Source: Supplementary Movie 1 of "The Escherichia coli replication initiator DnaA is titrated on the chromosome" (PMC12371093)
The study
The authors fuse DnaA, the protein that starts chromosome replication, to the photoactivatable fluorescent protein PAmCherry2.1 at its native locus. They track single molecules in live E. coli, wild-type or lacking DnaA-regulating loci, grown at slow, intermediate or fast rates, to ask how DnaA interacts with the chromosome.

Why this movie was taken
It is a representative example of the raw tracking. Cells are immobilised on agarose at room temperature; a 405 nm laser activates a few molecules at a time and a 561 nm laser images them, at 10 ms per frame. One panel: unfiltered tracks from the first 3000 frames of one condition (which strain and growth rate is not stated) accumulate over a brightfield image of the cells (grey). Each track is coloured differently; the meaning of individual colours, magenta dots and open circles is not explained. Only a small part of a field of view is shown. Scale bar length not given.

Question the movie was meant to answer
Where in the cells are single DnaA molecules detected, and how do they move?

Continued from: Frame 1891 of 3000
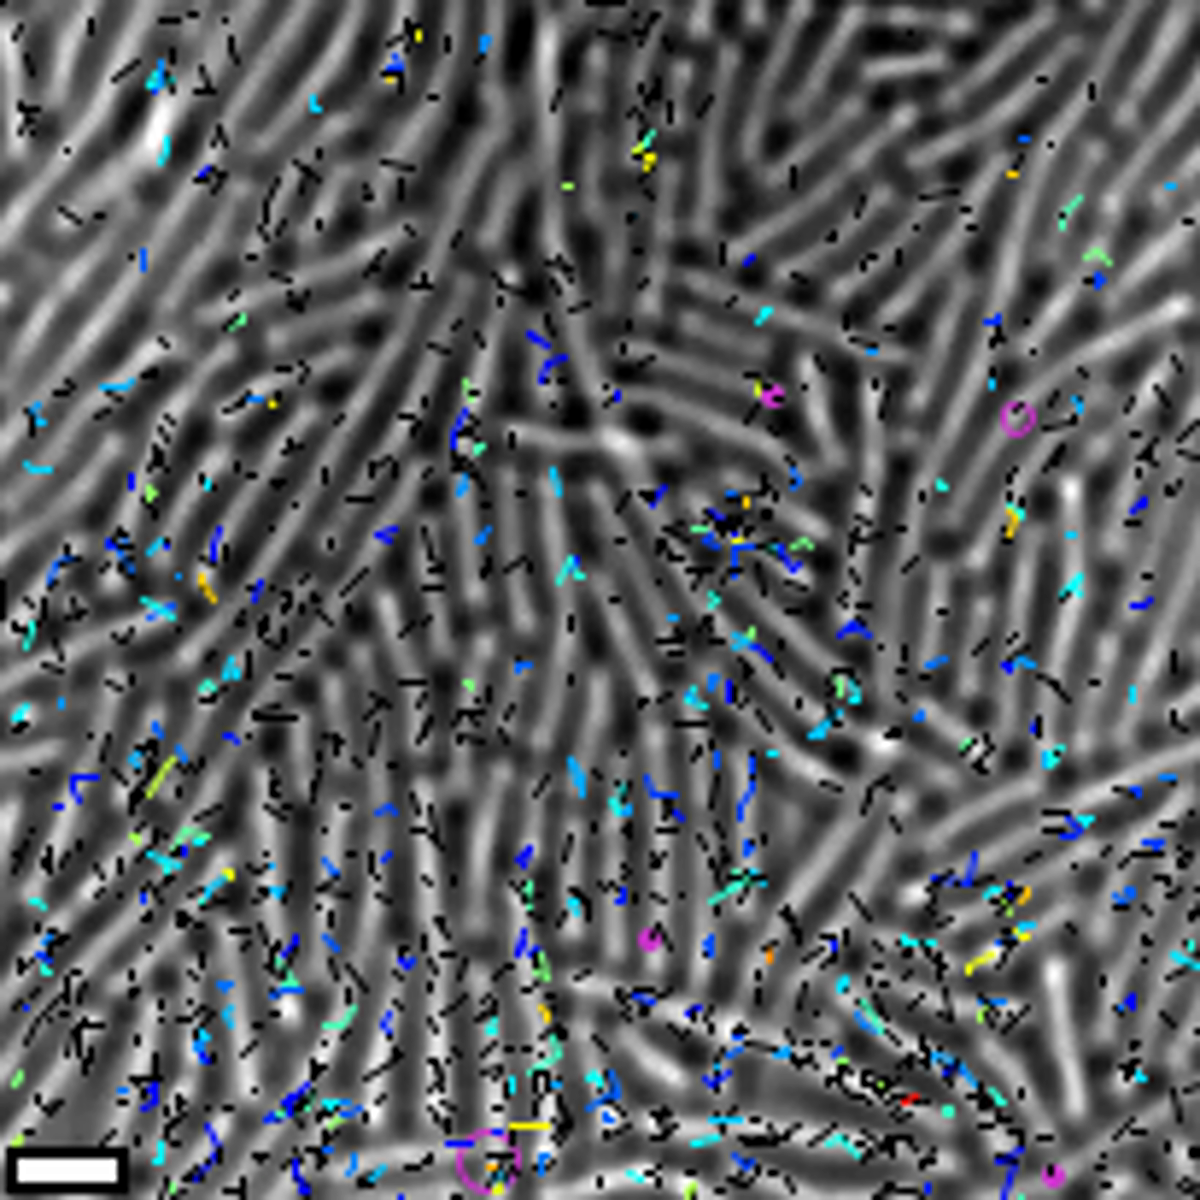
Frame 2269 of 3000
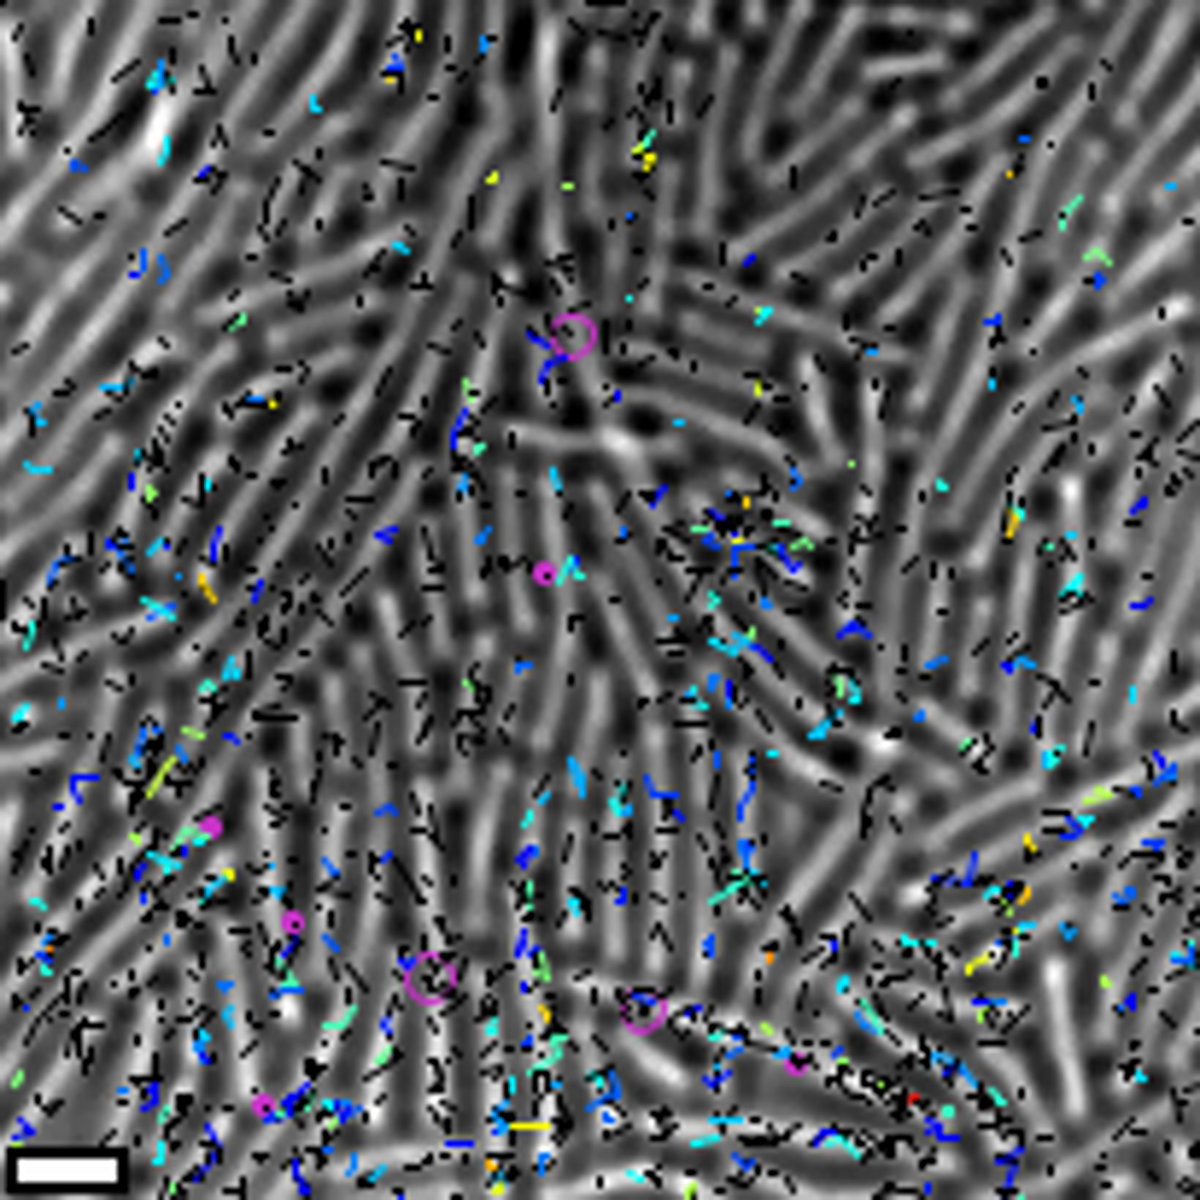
DnaA is sampled at several points along the same cells over these 3.8 s. Long oblique rods near the right edge gain one trace by frame 1966 and three more between frames 2086 and 2126; two of these, in neighbouring stretches of one rod, start within about 0.1 s of each other, well over a rod spacing apart. Either two molecules were active at nearly the same time or one track was broken, but both readings place DnaA away from any single fixed focus. The upper part of the lower-central strip also gains two traces along its axis by frame 1936, extending the range of sites seen there. This again favours many contact sites along the nucleoid.

In narrow, near-vertical rods left of centre, a patch that had already collected about ten short traces gains roughly four more between frames 2141 and 2206. Many equally small regions of the field receive traces this fast, so the gain needs no special DnaA cluster; a blinking PAmCherry, a broken track or a few molecules visiting the same stretch of nucleoid would suffice. The upper-right patch remains sparse.

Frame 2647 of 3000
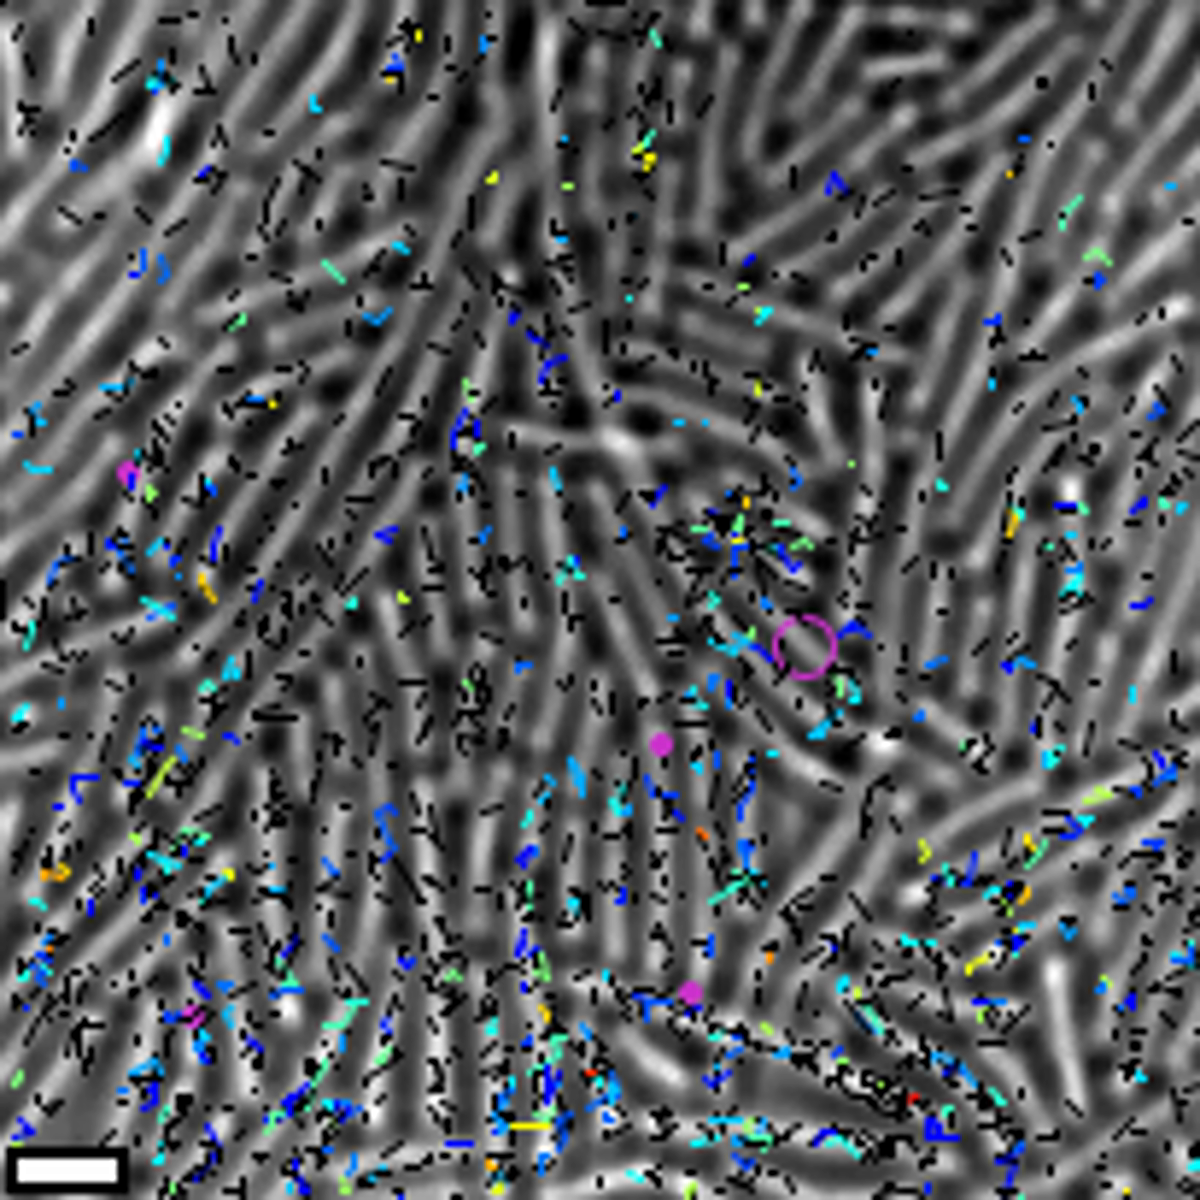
DnaA still makes wider excursions while many new tracks stay compact. In a rod left of centre in the lower half, a trace a little under a cell width long appears along the axis by frame 2441, within about 50 ms, touching an older, smaller one. That is fast enough to suggest diffusion, but the contact could be chance overlap.

A near-vertical rod toward the right edge gains traces at several points along its length. Two of them appear by about frame 2526, within 0.1 s of each other and about 1.4 rod spacings apart, probably from two DnaA molecules active at once in different parts of the cell, again fitting dispersed DNA contacts.

The patch of short traces in the narrow rods left of centre keeps gaining them slowly, near frames 2376, 2466 and 2571. DnaA therefore remains detectable there, as expected if different molecules visit the same stretch of nucleoid from time to time; a single fluorophore returning after long dark periods is possible but less likely.

One cell in the sparse upper-right patch now carries a clear, bent DnaA trace, so the protein is present and mobile there, and low detection remains a plausible reason for the sparsity.

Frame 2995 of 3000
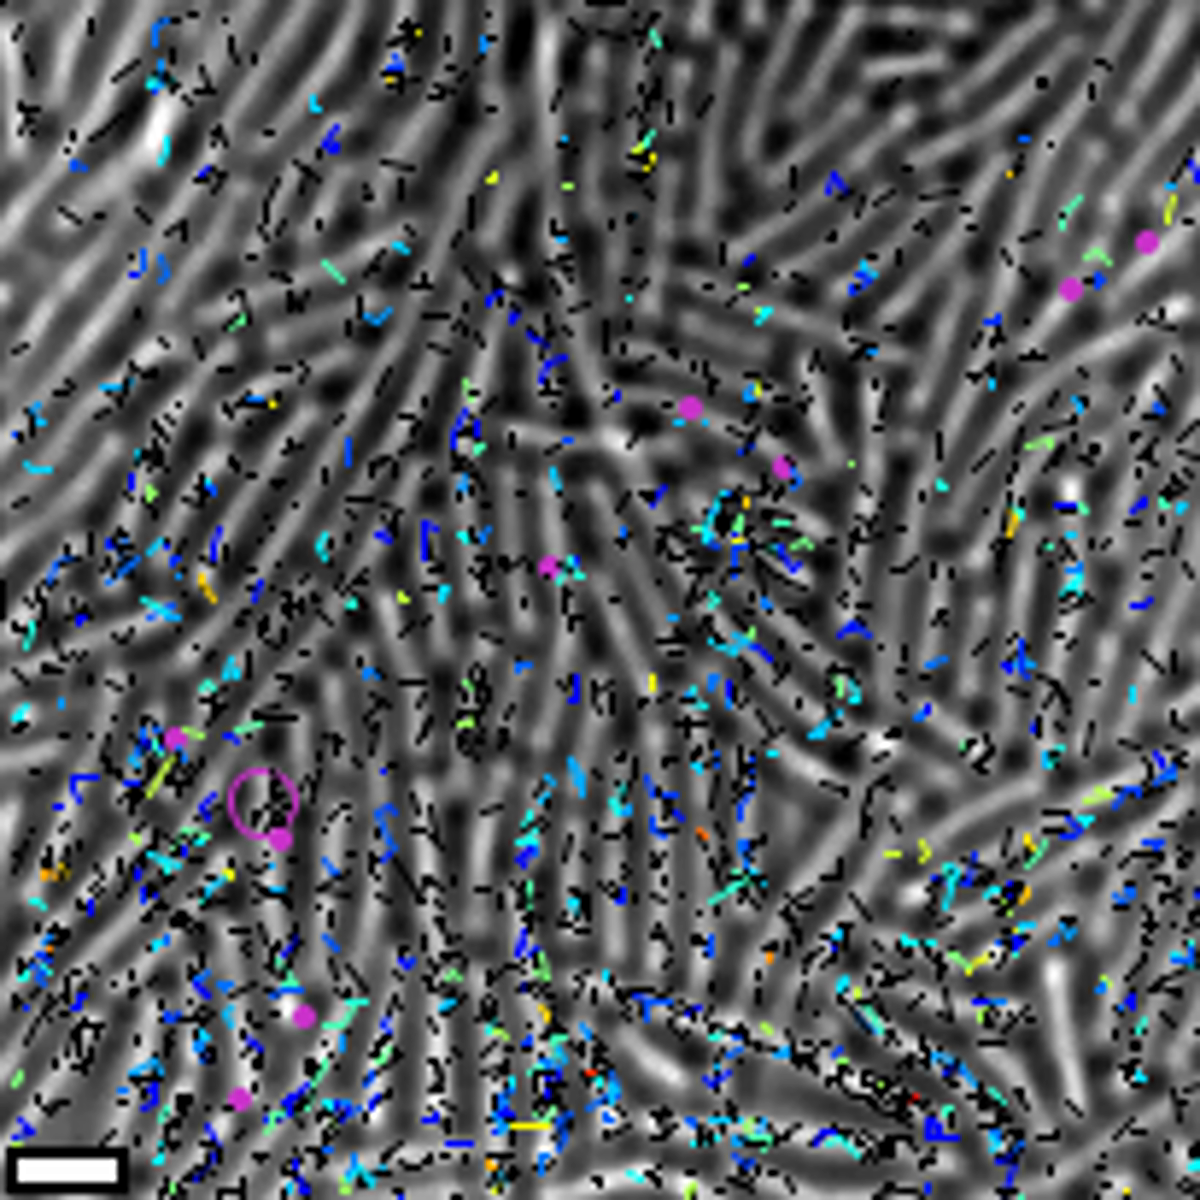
DnaA ends this roughly 30 s record as it began, sampled at many sites and moving by both confined and longer steps. In a narrow rod left of centre, a molecule is detected at frame 2706, and by frame 2711 a bent trace about a cell width long marks its path, mostly along the axis. Covering that distance within some 50 ms is too fast for chromosome motion, so it was probably diffusing, perhaps with brief DNA contacts.

The patch in the narrow rods left of centre fills in again: several overlapping short traces form a compact dark group between frames 2731 and 2756, and another trace joins by frame 2996. The group's speed suggests one blinking or broken-up track, whereas repeated detections there across the movie suggest that DnaA keeps visiting this region. The crowded central knot gains its own quick volley near frames 2951 to 2971, and a compact group appears at the edge of the sparse upper-right patch by frame 2816.

Overall, the movie favours dispersed, mostly local DnaA movement, probably reflecting exchange between nucleoid contacts and diffusion. Without nucleoid or oriC markers, or the strain's identity, it cannot assign binding sites or test regulatory loci.

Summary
DnaA starts replication at oriC, but from other work it also binds many other chromosomal sites, so each molecule probably alternates between DNA contacts and diffusion. PAmCherry activation reveals a few molecules at a time, so the growing map records cumulative sampling, not rising DnaA levels; new traces arrive at a roughly steady rate throughout, with no sign that the activatable pool runs out. No tracks were drawn at the start. By 3.8 s short traces were scattered through many cells, and by 7.6 s successive detections lay along several long rods. Most traces stayed local, typically under half the spacing between neighbouring rods, and nearly all clearly drawn tracks were complete within about 50 ms. A few molecules crossed about a cell width or more in that time (for example at 4.2 s and at 27.1 s), far too fast for DnaA carried by chromosome motion. Between 16.1 and 18.9 s, separate detections marked different positions along one narrow strip of rods. Some small regions collected quick volleys of traces (3.9–4.1 s, 27.3–27.6 s and 29.5–29.7 s). By 30 s tracks covered much of the population, unevenly. The cells are one still image, so growth cannot be judged.

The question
The movie answers partly. DnaA is detected at many positions along the rods, with no obvious single site per cell (frames 757, 1513 and 2995). It shows both compact tracks, consistent with DNA-bound molecules, and longer excursions, probably diffusion with brief DNA contacts (frames 426, 1111 and 2711). Tracks only a few frames long can look compact by chance, so they are weak evidence of binding. The nucleoid and oriC are unmarked, so binding to either is inferred, and a minority pool at oriC could be missed. Tracks are unfiltered and projected, and some cross cell boundaries (frames 1676 and 1866), so linking errors probably inflate some movements; the tracks also sit about a fifth of a rod spacing to one side of the cells, so crossings and positions across a cell's width need caution. Bound fractions, residence times and effects of regulatory loci cannot be read from this movie.

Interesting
First, one patch of narrow rods left of centre is revisited throughout the movie, from 1.3 s to 30 s, with a compact volley at 27.3–27.6 s, and a nearly transverse cell has a similar volley at 3.9–4.1 s. I read the volleys as one blinking or broken-up track, with moderate confidence, because PAmCherry blinking can create apparent clusters (PMC6372142); the slower returns are no more frequent than in many other regions and probably reflect different DnaA molecules. A transient DnaA assembly is possible. Blinking statistics in fixed cells, a labelled oriC and untagged cells, to exclude spurious autoblinking spots known in bacteria (PMC6145920), would separate these.

Second, detection differs between neighbours: one bright, isolated rod near the lower right stays almost bare to 30 s beside heavily tracked cells. Uneven illumination across the field should not differ so sharply between adjacent cells, so this could mean low DnaA, a damaged cell or poor focus. I am confident of the difference, not its cause. Exhaustive photoactivation with a viability dye and focal stacks would test it.

Third, some long rods carry detections along most of their length without clear gaps. DnaA could occupy several nucleoids and the cytoplasm between them, or the rods could be end-to-end chains. Confidence is low; nucleoid and membrane stains, with tracks mapped onto them, would decide.

